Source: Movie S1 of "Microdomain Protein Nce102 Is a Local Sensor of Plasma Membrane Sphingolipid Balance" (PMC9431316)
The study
The authors use live fluorescence microscopy, drug treatments and lipid mass spectrometry in budding yeast (Saccharomyces cerevisiae) to study Nce102, a plasma membrane protein, and its relation to sphingolipids. Nce102 is a component of the MCC, a furrow-shaped plasma membrane microdomain that appears as patches in fluorescence images.

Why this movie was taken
It follows the same living cells over time after sphingolipid synthesis is blocked. Cells of a BY4742-background strain expressing Nce102-GFP were grown for 6 h, then given 10 µM myriocin, an inhibitor of sphingolipid biosynthesis, at time 0. The single grey channel is Nce102-GFP, so brightness reports where the tagged protein is and how much there is. Confocal imaging, one panel; the matching figure shows maximum intensity projections of 9 focal planes, and the movie is probably the same. There are 11 frames, with printed times from 10 to 110 min, so about 10 min apart. Scale bar 5 µm.

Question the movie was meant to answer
What happens, if anything, to the distribution of Nce102-GFP in mother cells and buds during myriocin treatment, and over what time?

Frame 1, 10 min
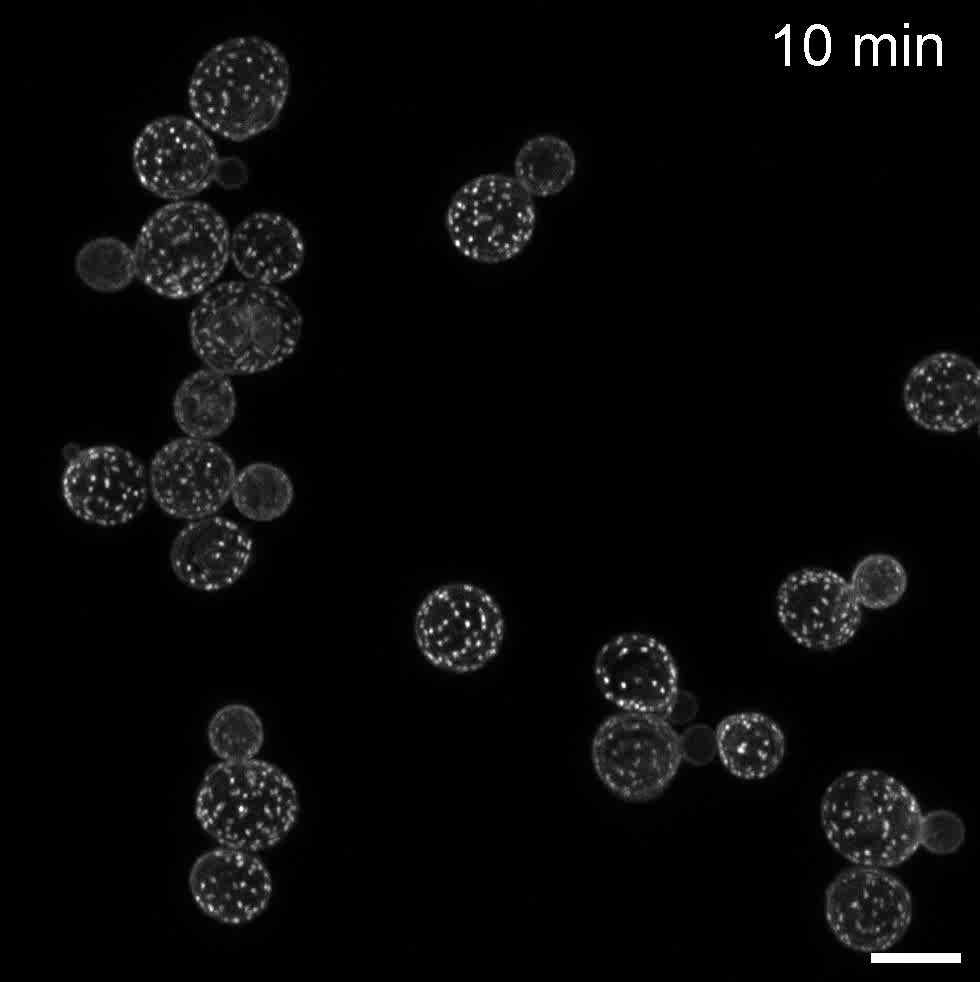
These budding yeast keep Nce102, a four-span membrane protein, mostly in MCC patches. From other work, these are plasma membrane furrows shaped by eisosomes, the Pil1/Lsp1 scaffolds beneath them, and they stay nearly immobile while Nce102 can exchange with the surrounding membrane. Nce102 has been proposed to sense sphingolipids and restrain Pkh kinases, linking lipid supply to eisosome organisation and to control of sphingolipid synthesis. Myriocin blocks serine palmitoyltransferase, the first step of that synthesis. Existing sphingolipids remain, so the membrane pool should fall gradually through turnover and dilution by growth. The experiment asks whether Nce102 keeps its place as that happens.

Ten minutes into treatment, mother cells still hold Nce102-GFP in dozens of separate bright patches, with a weaker signal in the membrane between them. Small buds have a dim, even outline without clear patches, while some larger buds carry a brighter membrane signal and a few faint patches. This gradient fits normal bud development, in which new membrane arrives first and eisosomes assemble as the bud enlarges. A few cells also show faint internal signal, probably from the secretory pathway or vacuole. Without a pre-drug frame, an early drug effect cannot be excluded, but mother-cell patches are clearly intact.

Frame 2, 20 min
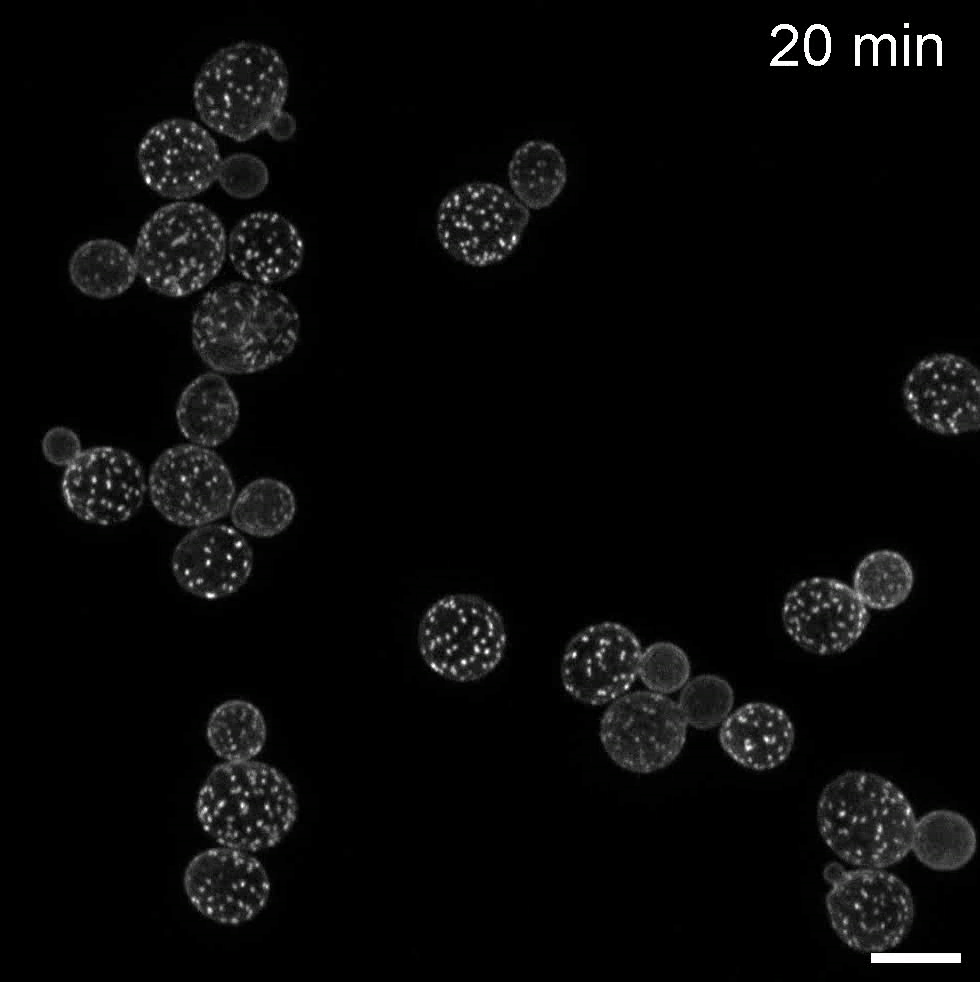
The cells are still growing and budding, so ten more minutes without new sphingolipid synthesis has not stopped polarised secretion. Two cells have put out new buds, and several existing buds have enlarged sharply; one large mother's bud has nearly doubled its surface area. That growth needs secretory vesicles, which probably draw on existing lipid stores. Nce102-GFP enters this new membrane as an even outline, and some small buds brighten relative to their mothers as they expand, so supply probably outpaces dilution there; overall brightness looks equalised between frames, so only such relative changes can be read. The protein is probably newly made and delivered with the vesicles, although diffusion from the mother could contribute. Other work reports that myriocin induces Nce102 expression [PMC6723945].

Several older buds now show more distinct faint patches, consistent with eisosomes still assembling and recruiting Nce102. Other buds of similar size remain smooth. Their membrane may simply be younger, but early drug interference with assembly cannot be ruled out. Mothers keep their patches with no consistent loss, suggesting that remaining sphingolipids still suffice for established MCCs.

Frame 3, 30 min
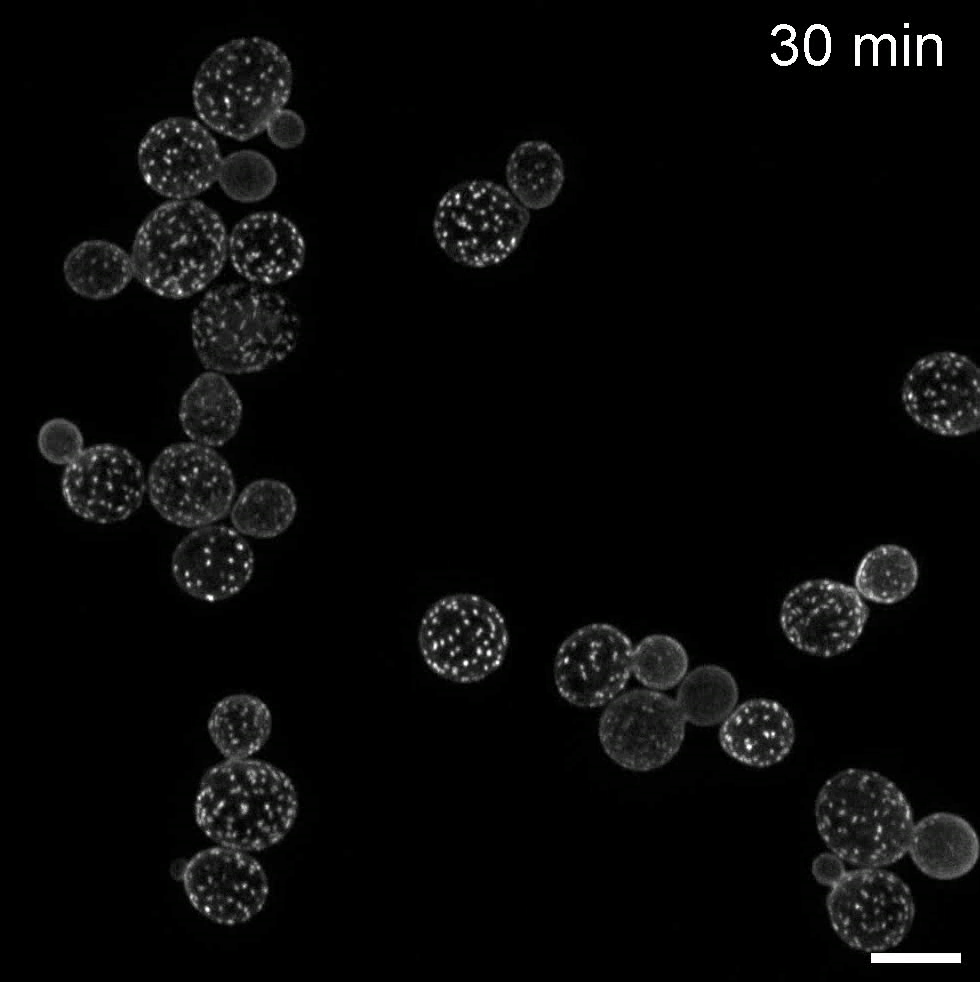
The buds are now diverging: some keep building MCC patches while others expand with a smooth membrane. Secretion still supports growth, since one more mother has put out a tiny dim bud and most small buds are larger. In several older buds the Nce102-GFP patches stand out a little better. One bright bud has gained membrane signal and discrete spots at its edge, strongest on the side facing its mother. Its neck, open at 10 min, now shows two separate outlines, so this pair has probably completed cytokinesis. The signal facing the mother may therefore be membrane delivered for division, added to eisosome assembly, which in untreated yeast proceeds from the neck toward the tip.

The smooth buds include one as large as that patchy bud, so size alone does not explain the difference. The patchy bud is further through its cycle, so rapid growth may have outrun scaffold assembly in the smooth ones, or falling sphingolipids may already be keeping Nce102 out of new MCCs. Most mothers hold their patches. One initially dim mother looks more diffuse, with fainter patches, but a single cell cannot establish a drug response.

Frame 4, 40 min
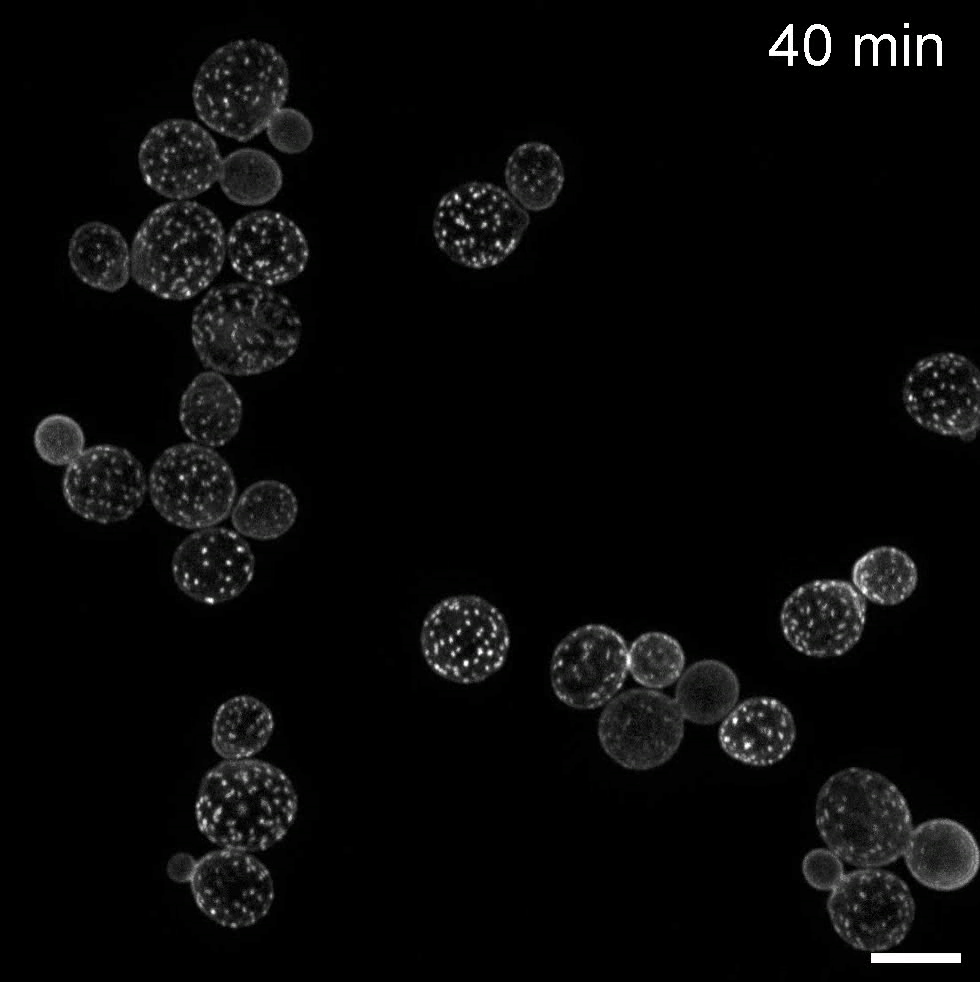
Nce102 is beginning to lose patch contrast in several mothers with smooth buds, though established MCCs persist elsewhere. In three or four of these mothers, including the large one beside the biggest smooth bud, patches are fainter, while some of their buds grow larger and brighter than they are. An unbudded cell and other cells keep strong patches, so uniform bleaching alone would not produce this pattern. Falling sphingolipids could be loosening Nce102 from MCCs, with some protein diffusing into the bud, but brightness looks equalised between frames, so total signal per cell cannot be judged, and a focus shift could contribute.

MCC assembly has not stopped. One nearly smooth bud has stopped enlarging and now carries several patches, while its neck has brightened sharply. Probably secretion has turned to the neck for cytokinesis, or two new membranes lie against each other there. This favours delayed assembly in that bud, whereas buds still expanding stay largely smooth. In the left-hand cluster, a patchy daughter has separated from its large mother at the neck. A tiny new bud at another cell shows that budding continues.

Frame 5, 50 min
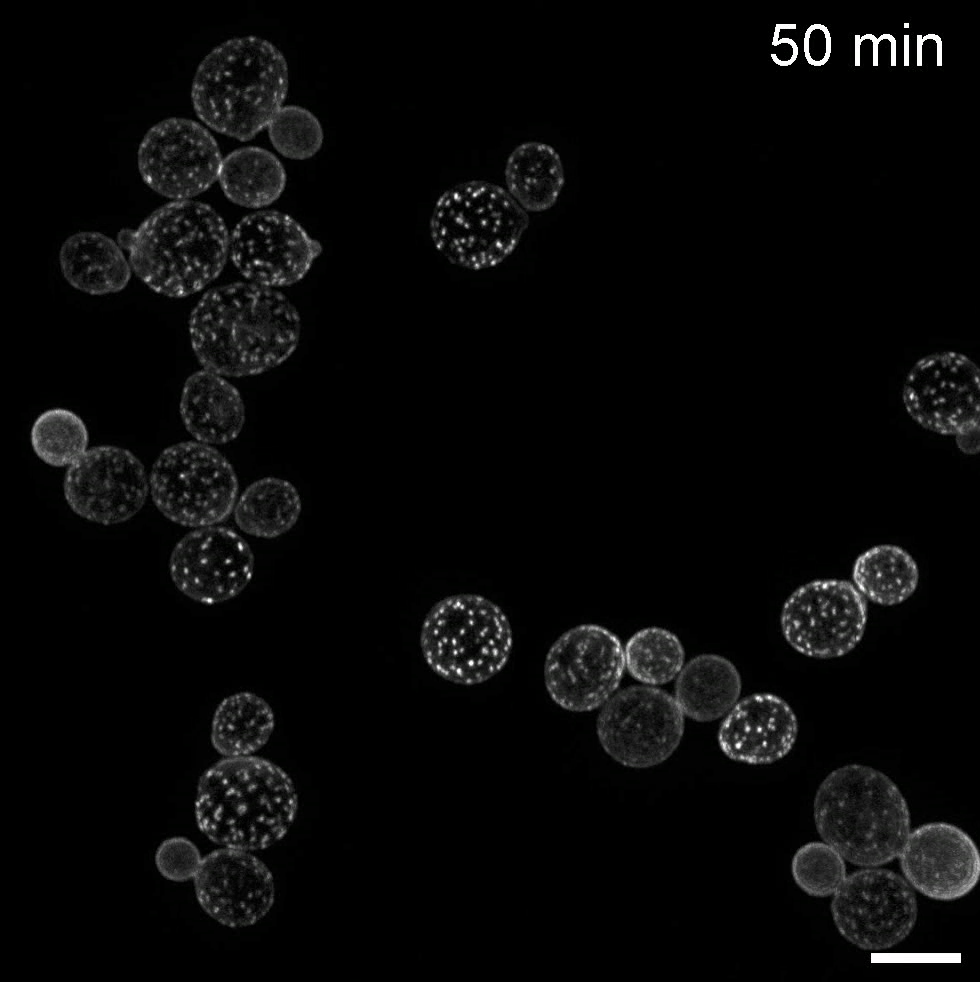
Nce102 is continuing to leave MCC patches, mainly in mothers that are feeding a growing bud. Patches fade further in the large mother with the biggest smooth bud, in its neighbour and in several other budding mothers, while most of their buds enlarge with an even membrane that is often brighter than the mother's. Unbudded cells keep strong patches, so a uniform drug effect is unlikely so far, and uniform bleaching alone would not flatten the patches of budding mothers selectively. Growth may dilute remaining sphingolipids fastest in budding cells, and released Nce102 could diffuse through the neck. Endocytosis and resecretion into the bud are less likely, since blocking sphingolipid synthesis is reported to prevent endocytosis [PMC7690685]. Transfer is not the whole story: the dim mother is now almost smooth, yet its bud stays dim.

Cell-cycle progress continues. The neck that flared at 40 min now shows two separate membrane outlines, supporting cytokinesis, and that daughter retains its patches. Another neck has brightened, probably approaching division, as faint patches appear in its bud. Two patch-rich cells have also started new buds.

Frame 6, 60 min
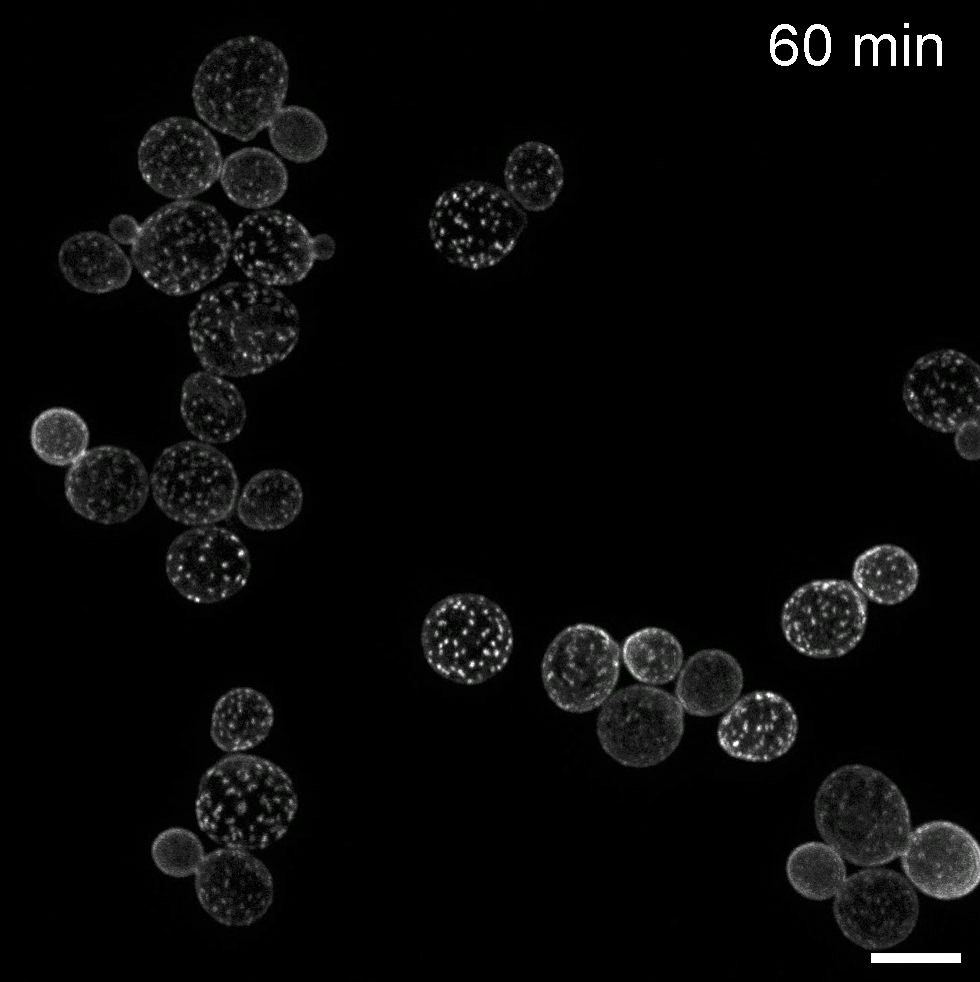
Nce102 remains split between two states: many non-growing or just-budding cells hold it in MCC patches, while mothers late in bud growth keep losing it. Patches weaken slightly further in the two mothers with large smooth buds, and the dim mother is almost uniform. The isolated unbudded cell keeps nearly the same bright patches, so Nce102 is not being released everywhere at once. Small losses in a few other cells could still be bleaching or focus.

Secretion continues: the two newest buds are now distinct and smooth, and older smooth buds enlarge. The biggest has nearly stopped expanding but carries only sparse, faint spots, which makes rapid growth alone a weaker explanation. Patch formation is not abolished. In the left-hand cluster, a bright bud has almost stopped growing, its first faint spots have appeared and its neck has flared, probably as secretion turns to cytokinesis. The neck that brightened at 50 min has resolved into two outlines, consistent with division there. The diffuse internal outline in one large mother has been visible since the start, so it is more likely a vacuole than a bud seen end-on.

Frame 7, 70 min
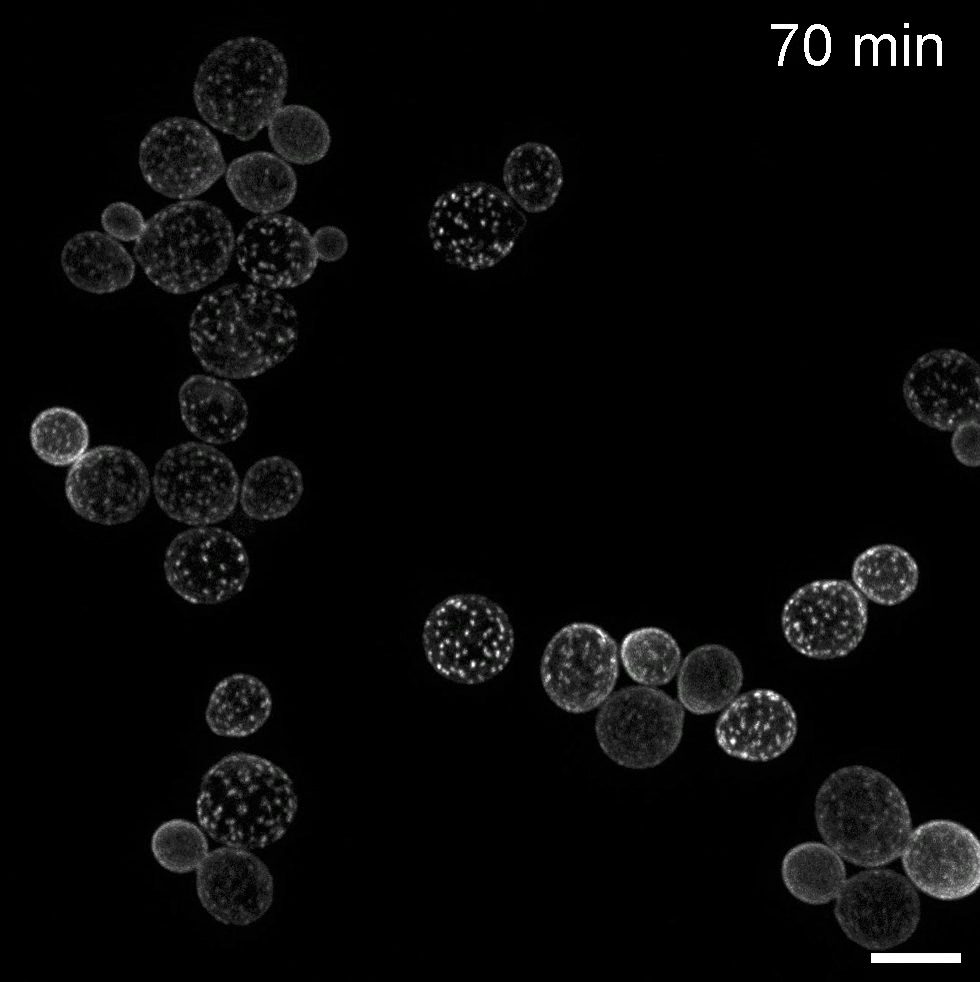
Nce102 is now starting to leave MCC patches in a cell that only recently began budding. Of the two patch-rich mothers that budded around 50 min, one has fainter patches as its bud enlarges with a smooth membrane already brighter than her own; the other, whose bud is still dim, holds strong patches. That fits the idea that bud growth dilutes the remaining sphingolipids. The unbudded cell below the left-hand cluster looks slightly dimmer, but its patches stand out from the membrane between them as well as before, so this is not clear release. The isolated cell is nearly unchanged.

The late-budding mothers remain almost smooth, and most of their large buds have gained little organised patching, so Nce102 reaches this membrane without being concentrated there. An exception is the bright bud in the left-hand cluster: it has stopped growing, its neck stays bright, and clear spots now stand out in its membrane.

Division still reaches completion. One patchy daughter has moved clear of its mother, presumably after its septum was digested. A sparsely patched bud has also pulled away at its neck, so cells can apparently divide without prominent daughter MCCs. The internal outline in the large mother persists with changing shape, as expected of a vacuole.

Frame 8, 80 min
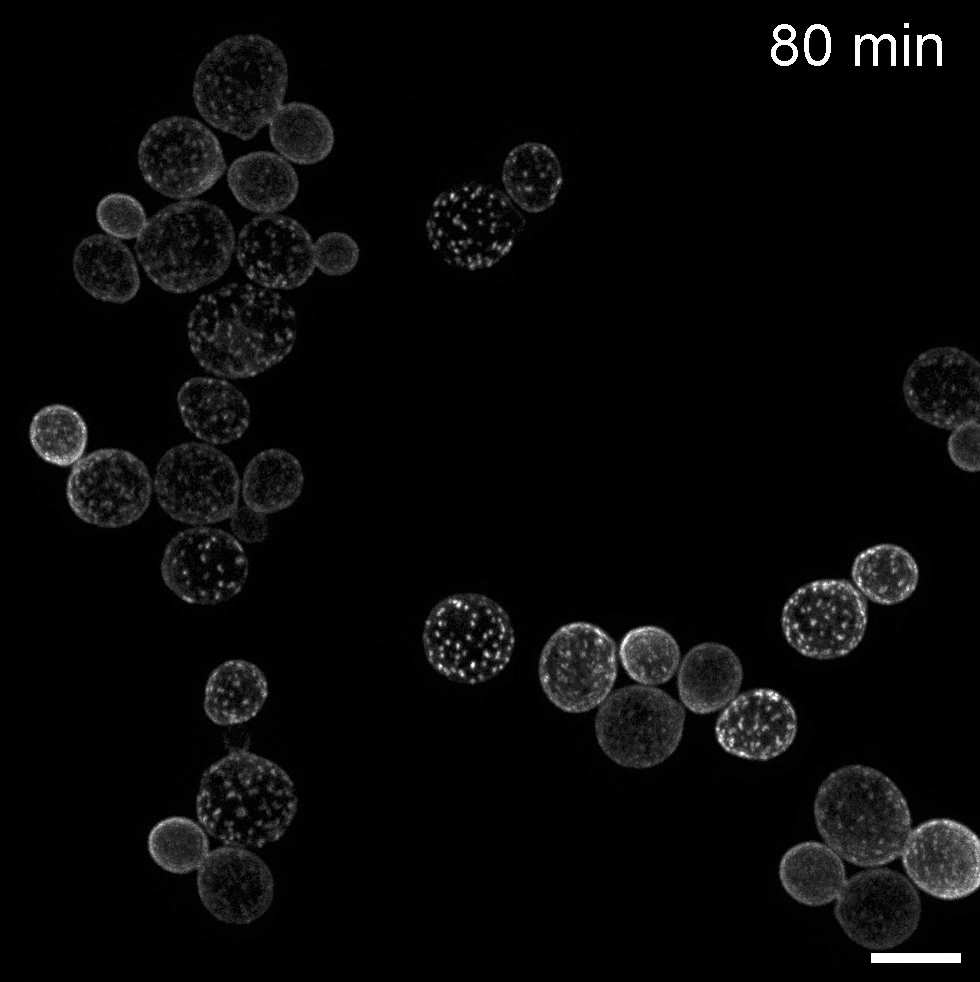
Nce102 is now leaving MCC patches in mothers soon after they begin budding, which strengthens the link to bud growth. Of the two younger mothers compared at 70 min, the one with the fading patches is now nearly diffuse, while its bud has enlarged and become much brighter than she is. The one that still held strong patches has begun to fade as its dim bud grows. The mother at the field's edge shows the same change. Falling sphingolipids probably weaken Nce102's retention, while secretion, and perhaps diffusion through the neck, fills the bud. Brightness looks equalised between frames, so bleaching cannot be judged directly; fresh protein in buds beside older, bleached protein in mothers could add to the contrast.

Budding may not be strictly required. The daughter that divided around 50 min has no bud, yet its patches are blurring into the membrane. The isolated cell and the bright mother-daughter pair keep strong patches, and the bright bud in the left-hand cluster now has an outline separate from its mother's and retains its spots.

Cells are still entering new cycles. One patch-rich mother has put out a very dim bud toward its previous daughter, which had already moved away, as expected for axial budding in haploids. Another bud, barely detectable at 70 min, is now clear in the left-hand cluster, where its likely parent's patches are fading.

